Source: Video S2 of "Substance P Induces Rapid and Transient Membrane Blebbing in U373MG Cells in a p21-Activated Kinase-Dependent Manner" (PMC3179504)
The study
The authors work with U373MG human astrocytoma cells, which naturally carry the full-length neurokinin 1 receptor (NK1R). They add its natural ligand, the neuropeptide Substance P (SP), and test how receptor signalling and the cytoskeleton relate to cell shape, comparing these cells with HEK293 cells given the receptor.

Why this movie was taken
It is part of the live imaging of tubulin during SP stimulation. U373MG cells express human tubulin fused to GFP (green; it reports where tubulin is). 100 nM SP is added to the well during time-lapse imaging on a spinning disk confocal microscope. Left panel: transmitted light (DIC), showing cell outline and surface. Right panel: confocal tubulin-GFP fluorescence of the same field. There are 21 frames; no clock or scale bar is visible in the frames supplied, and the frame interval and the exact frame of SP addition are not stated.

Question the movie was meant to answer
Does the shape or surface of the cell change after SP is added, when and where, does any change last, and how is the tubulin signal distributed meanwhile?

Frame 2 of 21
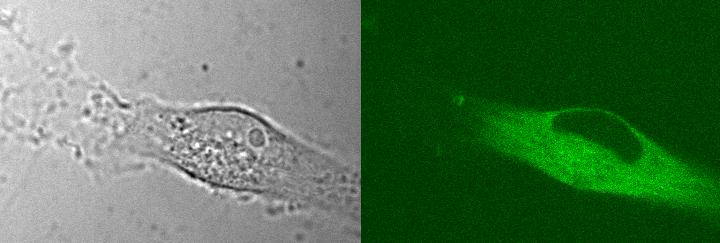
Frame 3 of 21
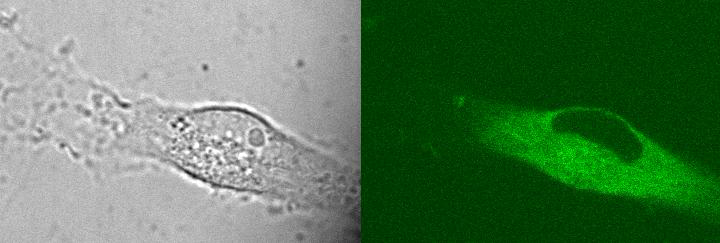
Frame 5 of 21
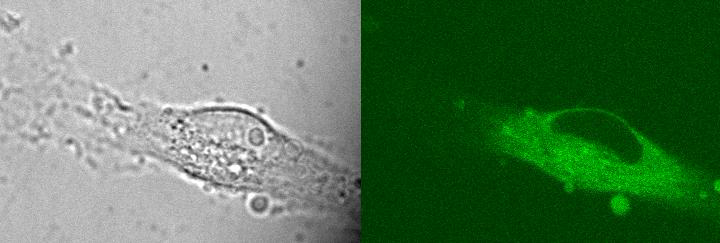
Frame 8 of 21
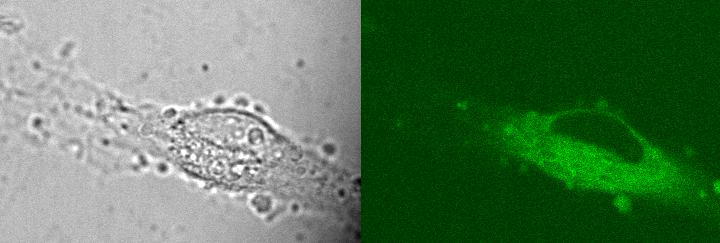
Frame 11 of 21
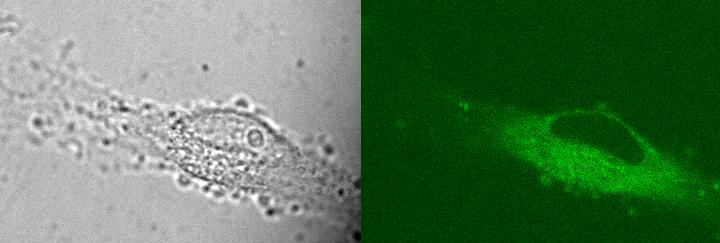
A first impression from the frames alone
Tubulin signal falls in both processes in the same interval in which blebbing begins. Frames: signal in both processes drops abruptly between frames 4 and 5 and falls further to about frame 9, while the body beside the nucleus changes little. Fixed specks in transmitted light stay sharp. Inference: so local and abrupt a loss is not simple bleaching. Processes may thin as contraction drives cytoplasm toward the body, lift out of the section, or lose polymer. Nothing in the background predicts a process-specific tubulin loss.

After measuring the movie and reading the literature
Cell ends dim in tubulin as blebs appear
In the one astrocytoma cell filmed, the tubulin glow in both tapering ends drops by a third to a half as the surface starts to bubble after Substance P, while the area beside the nucleus changes little; contraction that thins or draws in the ends is the likely but untested cause.

The cause of this effect cannot be tested here: there is no z-stack, volume marker, vehicle addition or second U373MG tubulin cell. What follows is one event in one cell.

The observation holds. In the interval when large blebs first appear, tubulin-GFP falls at both tapering ends, 2 of 2. Between frames 4 and 5 the left goes from 0.95 to 0.74 of its starting value and the right base from 0.98 to 0.84; by frame 10 they are 0.49 and 0.67. Cytoplasm beside the nucleus stays at 0.97 across the step. Bleaching over a plausible range of rates does not explain it.

It is less clean than first described. The far right end was already falling before the step, and a second body region falls to 0.86 by frame 9. Loss also runs along the body's flanks. The left end recovers even in raw values; the right recovers only after bleach correction.

Shape change is the best account, at about 70 %. From frame 7 an inward-displaced copy of the earlier image fits the ends better than dimming does, although at frame 5 on the left a uniform offset fits slightly better. Left-end texture in transmitted light creeps inward; the right shows almost no axial motion. The nuclear section starts enlarging at frame 5, but continues after the left end recovers. Blebs hold nearly half of the in-plane loss at frame 5, a third at frame 6 and about a sixth at frame 11. The body as a whole does not gain signal, so inward flow is not demonstrated. Static specks keep their contrast, against a stage focus jump, but that test used only synthetic blur.

Other movies are mixed. In S4, 1 of 1 U373MG cell given SP without drug retracts its tail within seconds, as blebs emerge. The one S1 SP field shows no clear outline retraction. In S3 one HEK293-NK1R cell loses process signal, from 126 at frame 5 to 40 at frame 9 and 8 at frame 10, while retracting out of plane; its neighbours were not validly measured.

Local microtubule loss remains possible. Depolymerised tubulin still fluoresces, which counts against it, but microtubules are not resolved and texture was too noisy to decide.

The source paper shows this cell in Fig 5A, dimmer ends included, without comment, and infers transient cortex contraction from impedance. What remains new is a measured, single-cell tubulin fall at the ends timed with the first blebs, and a caution that single-plane intensity may report shape rather than tubulin.

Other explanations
1. Stage focus drift or shift, about 12 %. For: it would clip thin ends and change the nuclear section; some signals drift in f1-4. Against: speck contrast unchanged; the DIC brightness step at f2-3, perhaps the addition, has no tubulin step. Never calibrated against a real defocus.
2. Local microtubule disassembly or array flow, about 10 %. For: receptor-triggered disassembly exists elsewhere. Against: disassembled tubulin-GFP still fluoresces; displacement fits better than dimming from f7. Fine texture (left 4.8 at f4, 5.2-5.3 at f5-6, 4.5 at f11; right 5.4 to 4.8, within the f1-4 range of 4.5-5.4) is too noisy to decide. Single microtubules are not resolved.
3. Transfer into blebs as the main cause, about 7 %. Bleb-region gain is about 33,000 of 71,000 lost at f5 (nearly half), 40,000 of 120,000 at f6 (a third), 25,000 of about 157,000 at f11 (a sixth); background scatter of the gain in f1-4 is -14,000 to +8,000. Blebs out of plane are not counted. So blebs are a real contributor at onset but not enough later in this plane.
4. Bleaching or display scaling, about 1 %: neighbouring regions step differently, no saturation (maxima 203-233).

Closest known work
Nearest: PMC3179504, the source (opened, main passages read): same cell, transient blebs with tubulin, cortex contraction inferred from impedance. Left as new: only the measured fall of tubulin signal at the tapering ends, its timing with the first blebs, and the left end's recovery, in one cell.
PMC9635824 (opened by keyword): neurites lose microtubule density and retract when membrane dynein speeds retrograde microtubule flow; differs in cell, trigger and time scale.
PMC3705140 (opened by keyword): growth-cone collapse and retraction with actin and microtubule labels in NG108-15; no SP.
PMC5417608 (opened by keyword): Gs-receptor microtubule disassembly and Rho activation in 3T3-L1; precedent for rival 2.
PMC3443220 (opened by keyword): NK1R blebbing in HEK293; no tubulin passage found.
PMC5477492, PMC5309899 (search openings only, not opened): RhoA activation raises traction.

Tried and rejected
Field drift, saturation and speck focus checked. First nuclear segmentation leaked into background and was discarded; redone. The left-edge metric jumps at f12-16 when it catches a granule, so only f1-11 is used. S3 lower-process boxes lay mostly off the cells (3-11 units), so my earlier statement that neighbours do not lose signal is withdrawn; the upper-process box is also 17 % saturated at the start. Automatic areas in S1 and S4 are unreliable with lighting changes (aprepitant dips to 0.80; U73122+SP slowly falls to 0.86; Y27632+SP to about 0.92; colchicine and IPA3 jump), so no inhibitor conclusion is drawn. S4 SP-panel frames 1-6 are a held still, so there is no moving pre-SP baseline, and its legend gives both 10 and 100 nM SP. The paper's text and Fig 5 were opened in the first batch, so the explanation was not blind to them.

